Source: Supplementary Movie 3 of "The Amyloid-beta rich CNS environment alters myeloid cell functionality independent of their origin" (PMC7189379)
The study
The authors use 2-photon microscopy through a cranial window in living mice to compare the brain's own microglia with myeloid cells that enter from the blood, in mice with and without Alzheimer-like amyloid plaques. They measure cell shape, process movement and behaviour after a small laser injury.

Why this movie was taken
It is the non-Alzheimer control with microglia left in place (Frac-GFP;TK−: CX3CR1-GFP, without the transgene that allows microglia depletion). These mice had been irradiated and given red-fluorescent bone marrow; only green is seen in the frames supplied. Green is GFP in endogenous microglia. The lesion, made in the cortex with about 200 mW for 3 s at one point, is autofluorescent. Imaging began right after it. Single panel; one frame per minute, clock 00:00 to 00:30 (read as hours:minutes; the supplement says 28 minutes). Stacks were about 70 µm thick in 2 µm steps; standard fields were 300 × 300 µm, but no scale bar is visible and the scale here is unconfirmed.

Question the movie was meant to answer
What do microglia and their processes do over about half an hour after a focal laser lesion in a brain without amyloid plaques?

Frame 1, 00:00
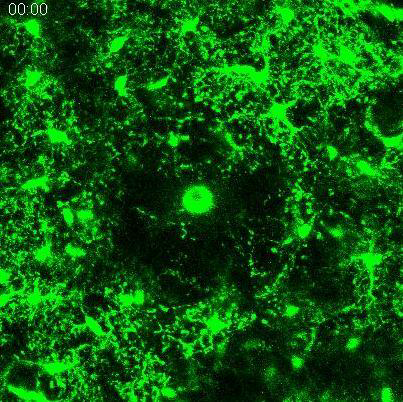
Microglia, the resident macrophages of the brain, share out the cortex here as a network of separate territories, each cell a small body with finely branched processes. GFP from the CX3CR1 locus fills these cells, so the bright bodies and the speckled mesh between them are microglia and their arbors, flattened from a thick volume. Elongated cells hug the rims of dark, rounded spaces that are probably blood vessels; these may be vessel-associated microglia or perivascular macrophages, which also express CX3CR1. In healthy brain, microglia are known to keep extending and retracting processes to sample the tissue while their bodies stay put. When cells rupture, leaked ATP and its product ADP act on microglial P2Y12 receptors and steer processes toward the source, with ATP release from astrocytes sustaining the signal. The laser burn tests that response without amyloid.

The tissue is now injured but not yet visibly answered. The autofluorescent lesion core sits in a zone with only a few thin process fragments, while dense arbors begin some distance away on most sides and show no obvious common orientation toward it. The sparse zone could reflect processes destroyed or bleached by the laser, or a gap already present between territories; without a pre-lesion frame, these cannot be separated.

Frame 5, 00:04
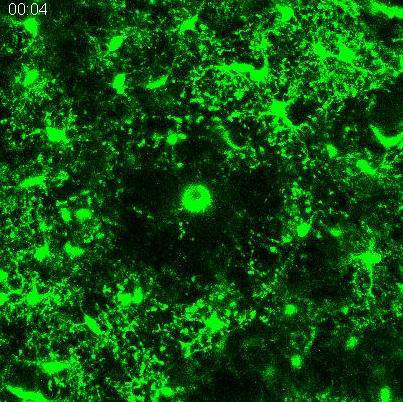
Microglia around the burn seem to be entering the first phase of the response: bead-like process endings multiply on the lesion-facing side of their arbors while the inner edge hardly moves. The change is clearest in the microglion below the lesion, whose inward side carries more separate rounded beads at 00:04 than at 00:00. Between that cell and the nearest flank, thin strands that reached into the sparse zone begin to bunch into short knots. The beads become more numerous without becoming clearly larger. In other work, ATP acting through P2Y12 produces bulbous process ends [PMC7769883]; that is probably what is starting here, although a small change of depth could mimic part of it.

The response is still local. The sparse zone remains uncrossed, and the few thin fragments beside the core stay roughly in place. The cell bodies keep their distance from the lesion, so the early reaction lies in the arbors and not in cell migration.

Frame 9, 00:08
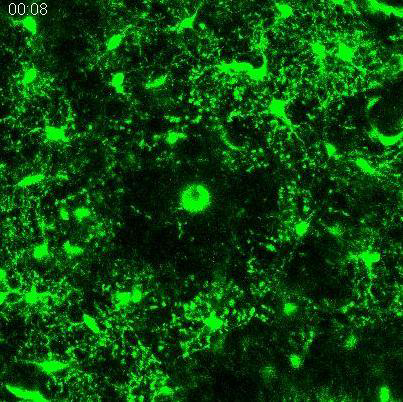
Microglia facing the burn have begun to shift their arbors inward, but only slightly so far. Between 00:04 and 00:08 the outer part of the sparse zone fills by about a third while the mesh farther out does not gain, so the change is not a general brightening. The leading edge on the near flank and below moves by only about a tenth of a core diameter. Processes therefore appear to gather at the margin before the margin itself advances much.

This pattern would fit processes polarising along a purine gradient, with P2Y12 signalling probably favouring actin assembly on the lesion-facing side. The response is uneven: the large branched microglion above the flank shows a stout, long process that does not point at the core, which may be ordinary surveillance or a branch in better focus. Cell bodies still hold their places, so recruitment of whole cells is not contributing.

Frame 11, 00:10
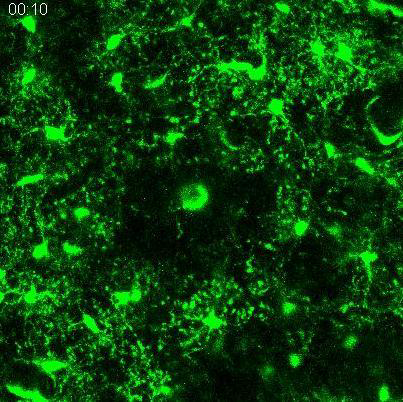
Microglia around the burn now begin to close in. Between 00:08 and 00:10 the beaded edge moves inward by about a fifth of a core diameter on the near flank and on the side opposite it, and by somewhat less below, while cell bodies keep their distance from the core. Each minute's step is close to the limit of what can be resolved, but it continues the slight inward drift of the previous minutes. Endings therefore appear to be extending toward the lesion, as expected if a cue is spreading from it.

The knot on the strand between the near flank and the cell below is now compact, so this process has shortened while its neighbours advance.

The branched microglion beyond the small vessel changes differently: its stout process looks thinner, and finer branches fan out below the body. It may be redistributing its arbor, but a small body elsewhere disappears in the last minute, so some cells probably lie at the limit of the imaged depth. The general dimming and the core's crescent need not mean the wound is changing.

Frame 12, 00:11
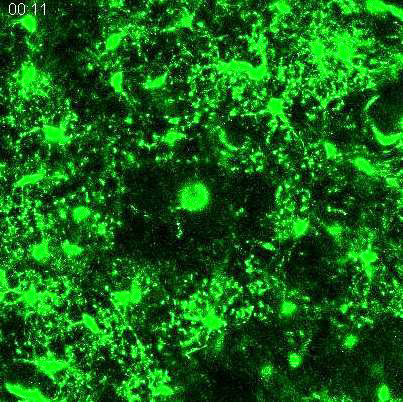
The microglia show no resolvable step toward the burn in this minute. Brightness rises everywhere at once, including in the autofluorescent core, so this is not a rise in GFP or sudden branching. Bodies that look larger and arbors that look denser are explained the same way, and so may be any beads that now seem slightly farther in. The core's crescent also fills, but its centre stays a little dimmer than its rim, so saturation is probably masking it.

The brighter view does test the sparse zone, which stays dark apart from short fragments beside the core, mostly faintly present at 00:10. It therefore probably holds few intact processes rather than many dim ones. Simple bleaching also becomes less likely, because soluble GFP should diffuse back into surviving, connected branches well within eleven minutes. Destroyed or retracted processes, or a pre-existing gap, remain possible. The fragments could be severed pieces or thin processes crossing the plane; their continuity with a cell is not visible.

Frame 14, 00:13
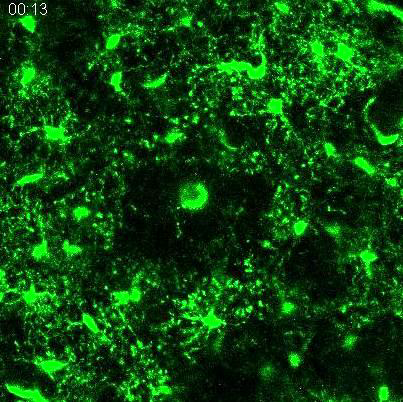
The microglia around the burn make no measurable step inward between 00:11 and 00:13, but they keep the ground already gained: the beaded edge on the near flank now lies about half a core diameter closer to the lesion than at 00:00. GFP dims together in bodies, arbors and core, so thinner-looking branches are not evidence of retraction, and the edge holds despite the dimming. The short fragment below the core stays in place while fading, showing neither growth toward the wound nor a visible link to a cell.

The core's dim interior is plain again, which may reflect a burn with an autofluorescent rim rather than a healing change.

In other mice, a ring of processes converges on a laser injury over about 20 to 30 minutes [PMC7769883]. An unfinished advance at 13 minutes is therefore not a failure to respond. The wide sparse zone also leaves these tips a long way to travel.

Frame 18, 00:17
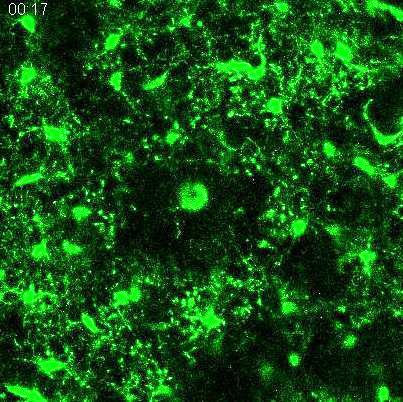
Seventeen minutes after the burn, the microglia are still closing in slowly, though a wide gap remains. Since 00:13 the beaded edge has moved inward by about a tenth of a core diameter on the near flank, slightly more below, and about a quarter on the opposite side. Scattered endings beneath the small vessel also lie closer to the core. Movement on several sides at once, with bodies holding their spacing, is not what sideways tissue drift would give; it fits processes drawn toward a common source.

The branched microglion beyond the small vessel seems to lose its long lower process, mostly in the last minute. Over the same minute, though, the vessel's rim comes into view, so a depth shift is likelier than retraction. The same caution applies to the coarser branches of the microglion below the lesion.

The fragment below the core persists in place. Surveying tips normally remodel within minutes, so it is probably a severed piece or a stable process, not an active probe.

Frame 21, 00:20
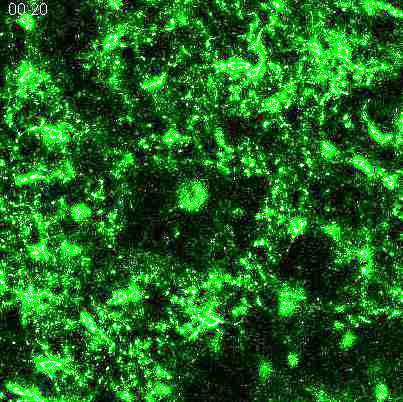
The microglia keep converging on the burn. Between 00:17 and 00:19 the lesion-facing beads on the nearest flank move inward by roughly a seventh of a core diameter, beyond the small sideways drift shared by cell bodies and core. The advance is still made by endings and not by whole cells, and could be purinergic guidance, although the cue is not imaged.

The fragment below the core shrinks to a dot by 00:18 and does not regain its length in the brighter 00:20 view, so dimming alone cannot explain the loss. It may be retracting, breaking down or leaving the plane. Depth change is plausible, since the field shifts slightly at 00:18, the small vessel's rim changes and the branched cell beyond it loses more of its arbor; this could also contribute to the inward step.

The tissue-wide brightening and coarse texture at 00:20 also affect the core, so the denser arbors there are not evidence of microglial activation, nor can they measure the advance.

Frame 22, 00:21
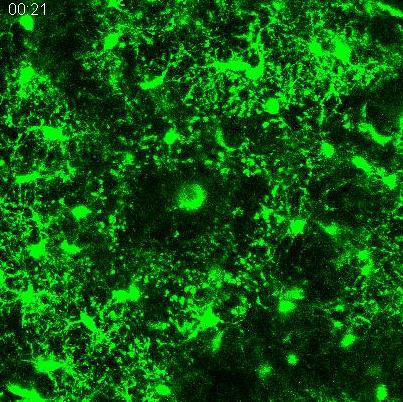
The microglia did not visibly move in this minute, but this cleaner frame shows how far they have come. Its brightness matches the first frame, so the two can be compared fairly: the beaded edge has moved from about three and a half core diameters from the lesion to about two and a half on the near flank, below and on the opposite side. Process density in the middle of the former sparse zone has more than doubled, while the mesh farther out is almost unchanged. The advance therefore reflects processes moving into the zone, although some change of depth may add to it.

Processes facing the burn end in blunt, knobby tips, while many farther out keep a lacy mesh. This supports real bulbous endings over the cross-sections a change of plane would give, and fits a signal that falls off with distance. The tips still do not reach the core. Cell bodies stay put, and the fragment below the core remains a dot, while the core keeps its dim interior.

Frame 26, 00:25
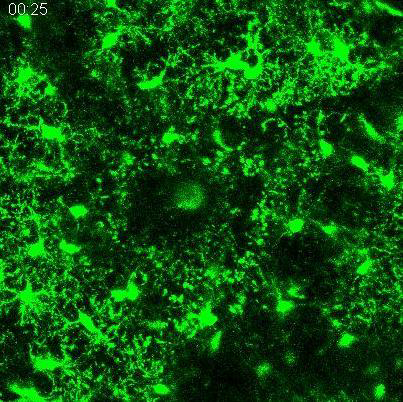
The microglia around the burn keep their swollen tips and go on closing in slowly. From 00:21 to 00:24 the knobby edge on the near flank gains about another seventh of a core diameter, with a smaller gain below, while the cell bodies hold. The core stays bright over these minutes, so a large depth shift is unlikely to explain this part of the advance.

At 00:25 the tissue probably does shift in depth. The core fades and looks smaller while many microglial bodies stay bright, and an elongated cell and a vessel rim change together, so these are not remodelling or healing. The blunt clusters persist at the new level, supporting real bulbs, and a gap around the core is present there too. Part of the inward step on the side below the opposite flank comes with this shift and cannot be credited to growth.

The dot below the core lasts until 00:24 and then disappears with the shift, so its loss is not evidence of breakdown. The tips are probably still following a cue from the wound.

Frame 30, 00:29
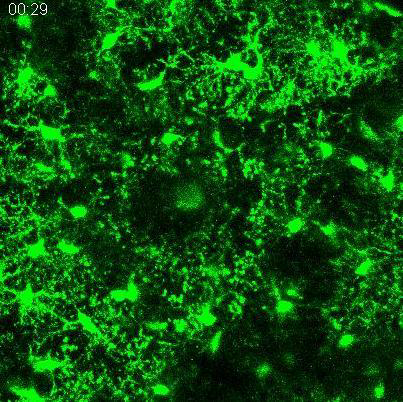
The microglia are still tightening their ring near the end of this half hour, but very slowly, and they have not walled off the burn. From 00:25 to 00:29 the beaded edge gains about a tenth of a core diameter on the near flank and below, and the inner part of the former sparse zone becomes slightly more filled. The rounded cluster beneath the small vessel keeps almost the same place. Tips may be slowing as they meet damaged tissue or as a purine gradient weakens, but neither is visible here.

Slow depth drift continues, since a vessel-associated cell fades gradually and the branched microglion's body above the flank blends into the mesh, so these small steps are less certain than the earlier ones.

The core stays dim, which fits a lasting depth shift, though fading autofluorescence is also possible. Microglial bodies otherwise stay put, so the visible response remains one of processes, without whole-cell recruitment.

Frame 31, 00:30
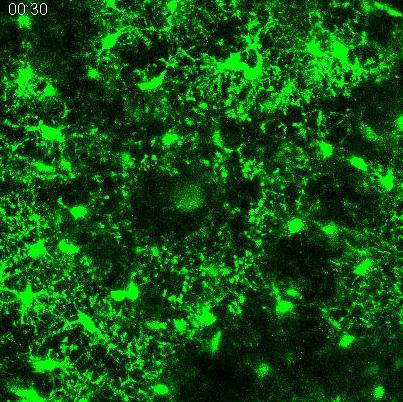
The microglia do not visibly advance or retract in this last minute, so the movie ends with the burn still unwrapped. Their bulbous endings beneath the small vessel, on the near flank and below the lesion stay where they were at 00:29. Fine branches sharpen beside a few distant cells while the mesh beyond the vessel coarsens, which is within frame-to-frame variation.

The endings now form a ring at a similar distance from the core on most sides, a little over two core diameters, and are thinner on the flank opposite the near one. At the start the edge lay at about two core diameters above the lesion but three to four elsewhere. The sides that began farther away have therefore advanced most, which fits processes drawn by a cue spreading from one point. Heat damage or toxic debris may make the innermost tissue hard to enter, but neither is labelled. Over the half hour, microglia move lesion-facing processes inward while their bodies stay where they were.

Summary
Microglia survey cortex with branched processes while their bodies hold territories. Injury-released ATP/ADP is known to guide processes through P2Y12 [PMC5783715], but that signal is not imaged here. At 00:00 a sparse zone surrounds the burn, with fine arbors beyond. In the first minutes bead-like endings multiply on lesion-facing branches, especially below; from about 00:05 the arbors shift inward, and by 00:21 blunt, bulb-like endings surround much of the zone.

The advance is slow but continuous: each minute's step is hard to see, and together they are large. The beaded edge moves from about three and a half core diameters from the lesion centre to a little over two on the near flank, below and on the opposite flank. Above, where it started at about two, it moves least. Process density in the middle of the former sparse zone rises about threefold, while the mesh farther out hardly changes. Cell bodies nearly keep their spacing from the core, so this is probably process extension, not migration. Depth drift, clearest at 00:25 when the core fades, adds to some late steps. The core is still unwrapped at 00:30.

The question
Largely answered. Without plaques, microglia keep their bodies in place while lesion-facing processes form bulbous ends and converge from most sides into a ring that narrows but does not close. Frames 00:00, 00:10, 00:21 and 00:30 show this best. If the frame spans the standard 300 µm, the near edge advances by roughly 0.8 µm per minute, similar to the process velocity of about 0.8 µm per minute reported toward laser lesions in Cx3cr1-GFP heterozygous mice [PMC13476746]; the scale is unconfirmed. Processes are reported to reach a laser injury in about 20 to 30 minutes when they start within about 45 µm [PMC7769883], so the wide sparse zone may explain the gap left here. The purinergic mechanism is untested, and one movie cannot show how amyloid or blood-derived cells would differ.

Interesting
First, the sides that start farthest from the burn advance most, so the endings finish at a similar distance all round. They may be stopping at a common boundary, or may simply not have arrived. Confident in the narrowing, unsure about a boundary; depth drift is a partial alternative, although a companion movie from a plaque-bearing mouse also shows processes moving inward around a core that does not shrink. Test with longer, depth-registered tracking of single tips, with and without P2Y12 blockade.

Second, the microglion below the lesion carries more beads on its lesion-facing side by 00:10 and fewer clear far-side branches by 00:30. It may be reallocating membrane and cytoskeleton toward injury. Low confidence, because other cell bodies appear beside it late, a sign of depth drift; test by reconstructing its full arbor over time, including before injury.

Third, the sparse zone already exists in the first frame and extends well beyond the burn core. Processes may have been destroyed or bleached, or the gap may be older. Confident it exists, unsure why; test with pre-lesion imaging, a cell-death dye, a membrane label and graded laser doses.

